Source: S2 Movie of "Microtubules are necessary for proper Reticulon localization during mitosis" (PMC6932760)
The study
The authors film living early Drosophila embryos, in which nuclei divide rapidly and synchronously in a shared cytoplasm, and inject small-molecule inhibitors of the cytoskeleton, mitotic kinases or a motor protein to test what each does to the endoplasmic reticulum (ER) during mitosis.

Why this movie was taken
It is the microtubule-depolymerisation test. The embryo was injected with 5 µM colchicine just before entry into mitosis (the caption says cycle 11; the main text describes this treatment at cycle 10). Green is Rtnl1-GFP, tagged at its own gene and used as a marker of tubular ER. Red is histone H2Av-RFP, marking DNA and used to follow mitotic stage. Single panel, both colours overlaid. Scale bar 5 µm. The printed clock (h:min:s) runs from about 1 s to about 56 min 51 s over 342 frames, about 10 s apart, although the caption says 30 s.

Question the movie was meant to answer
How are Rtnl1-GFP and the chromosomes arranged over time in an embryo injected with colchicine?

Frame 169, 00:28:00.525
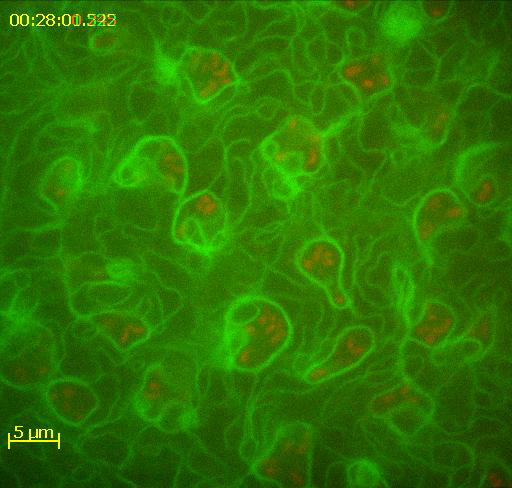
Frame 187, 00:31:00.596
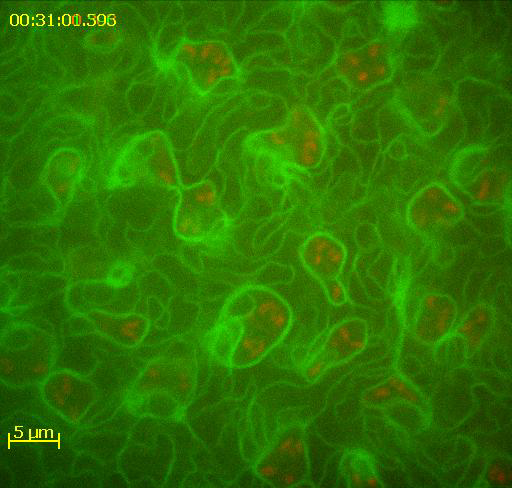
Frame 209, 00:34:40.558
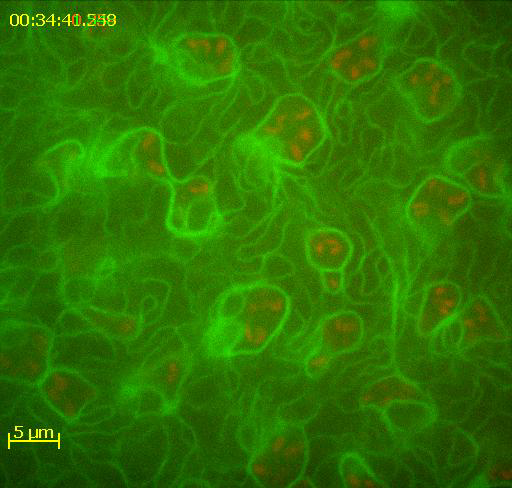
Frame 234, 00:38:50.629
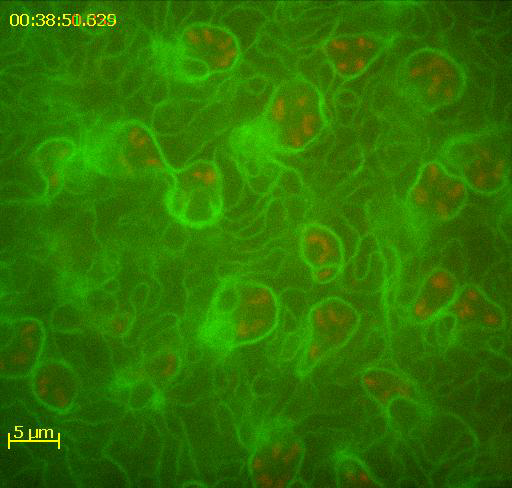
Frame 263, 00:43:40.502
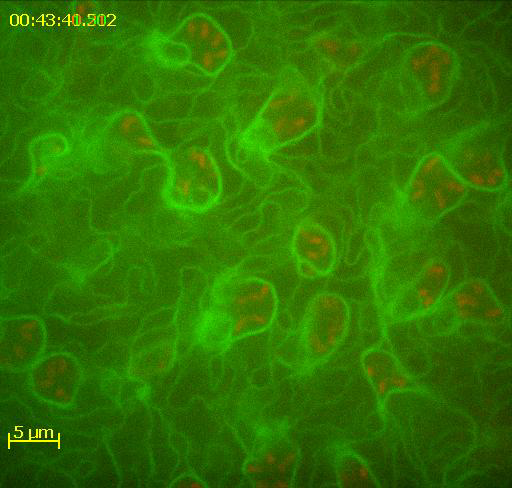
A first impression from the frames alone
Two neighbouring mitotic nuclei stay joined for half an hour and may briefly open into each other. Seen: the envelopes meet at one sharp corner from about 27 min and stay joined. At about 52:30-55:30 the two rims run on as one hourglass with no visible Rtnl1 boundary across the neck, while H2Av clumps lie near it on both sides. A boundary returns by about 56:00. Inference: transient fusion between nuclear envelopes, perhaps because ER fusion machinery meets closely apposed outer membranes once microtubule spacing is lost. A tilted septum could look the same.

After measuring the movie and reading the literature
Two stuck nuclei briefly lose their visible wall
In one fly embryo whose microtubules were dissolved, two neighbouring nuclei stuck together for about half an hour, and for about three minutes the marked wall between them faded from the image, most likely because it tilted, though a real opening is not excluded.

First the limit: this is one event in one optical plane of one embryo. The tests that would settle it, a z-stack through the neck, a soluble nuclear probe or electron microscopy, cannot be run on this file.

In this colchicine-treated fly embryo the chromosomes stay condensed and Rtnl1 outlines each nucleus as a sharp rim around a dark lumen. Two nuclei that start apart touch at a corner from frames 159-163 and stay in contact to the end, about half an hour. At least two other pairs in the field also join. Loss of microtubule spacing is a natural cause, but it is inferred: no colchicine repeat or matched uninjected movie was available.

The fading of the boundary is real in the pixels. The weakest barrier between the two lumens never fell below 0.76 of rim contrast in frames 150-285 (0 of 136 below 0.5), then was below 0.5 in 18 of the 21 frames 315-335, lowest 0.24, and recovered to 0.76-0.93. There is no splice or frame-wide focus change. In the other two joined pairs it never fell below 0.65. An open neck within a lobed nucleus is detected by the same measure.

Whether the nuclei truly opened is not shown. After allowing for blur from the two side rims, the green summed along the path still holds about 70% of its closed value at 317-321 and slightly more than it at 322-329. A tilted wall does this. The absolute fraction depends on the blur assumed, and haze adds to it, so this is support rather than proof. The same nucleus showed a grey veil and an apparently missing rim two minutes earlier, and 3 of 7 nuclei have long-lasting rim gaps in this plane. Going the other way, 4 of 7 nuclei have no long gap, both outer rims stay sharp, and at 318-324 the neck is only 3-8 grey levels above predicted rim blur. In-plane histone falls in one nucleus and rises in the other, but this continues after re-closing and no clump is seen to cross.

I put a tilted or thinned wall at about 65%, a real brief opening at about 20%, and local loss of Rtnl1 from an intact wall at about 12%.

The paper does not report it: its colchicine figures end by about six minutes. It does report fusion of daughter nuclei with cytochalasin D, and lasting fusions are published in haploid and cyclin-depleted embryos. What may be new is the half-hour contact and, less likely, a reversible neck.

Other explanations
Real transient opening between the compartments (about 20%; 1 event in 3 joined pairs). For: smooth hourglass rims, barrier 0.24, excess over rim blur of 3-8 levels at 318-324, orderly re-pinching; the measure detects a visibly open neck in a lobed nucleus at 0.45-0.5; the H2Av fall in A and rise in B would fit transfer. Against: residual wall-like signal, veil and rim-gap controls, 2 of 2 other joined pairs stay walled, no clump seen crossing, and the H2Av change continues after re-closing, so focus or shape is as likely. -- Continuous wall that locally lost Rtnl1 (about 12%). For: rims are patchy. Against: nothing here tests it. -- Frame-wide drift, defocus, bleaching or splice (about 3%): no sign in checks. Local height change is part of the leading explanation.

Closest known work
Nearest opened: PMC6932760 (source): close daughter nuclei fuse at telophase after cytochalasin D, same embryo type and markers; permanent-looking, not mitotic arrest. PMC5374399 (opened): in maternal-haploid embryos chromosomes of neighbouring nuclei merge in metaphase or anaphase (4.5% +/- 3.8% of nuclei per cycle; none seen in 1015 wild-type nuclei); no membrane marker, lasting. PMC4331435 (opened): more telophase nuclear fusion after cyclin B plus B3 knockdown. Left as possibly new: long-lasting contact between arrested nuclei under colchicine, and, if real, a reversible neck. Abstract only: PMC9671068 (atlastin and mitotic ER), PMC4291462 (yeast envelope fusion).

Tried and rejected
Splice, drift and frame-wide defocus: no sign. H2Av transfer: in-plane sums change in the direction expected for transfer, but also after re-closing and without a crossing clump; unresolved, not used as support. First summed-signal measure showed dips to 268-380 at 317-320 and 337-368 at 333-334 against 600-800 closed; it ignored rim blur and three frames (304, 305, 342) took detours, so a check replaces it; a check was a script error. Local two-rim fits are noisy because the narrowest point moves. Lobed nucleus: a wall appears across its neck around frames 184-198 and the walled-off lobe fades by about frame 285; the lobe may just leave the plane, so it is not counted as fusion. Sister origin of the pair is unknown.

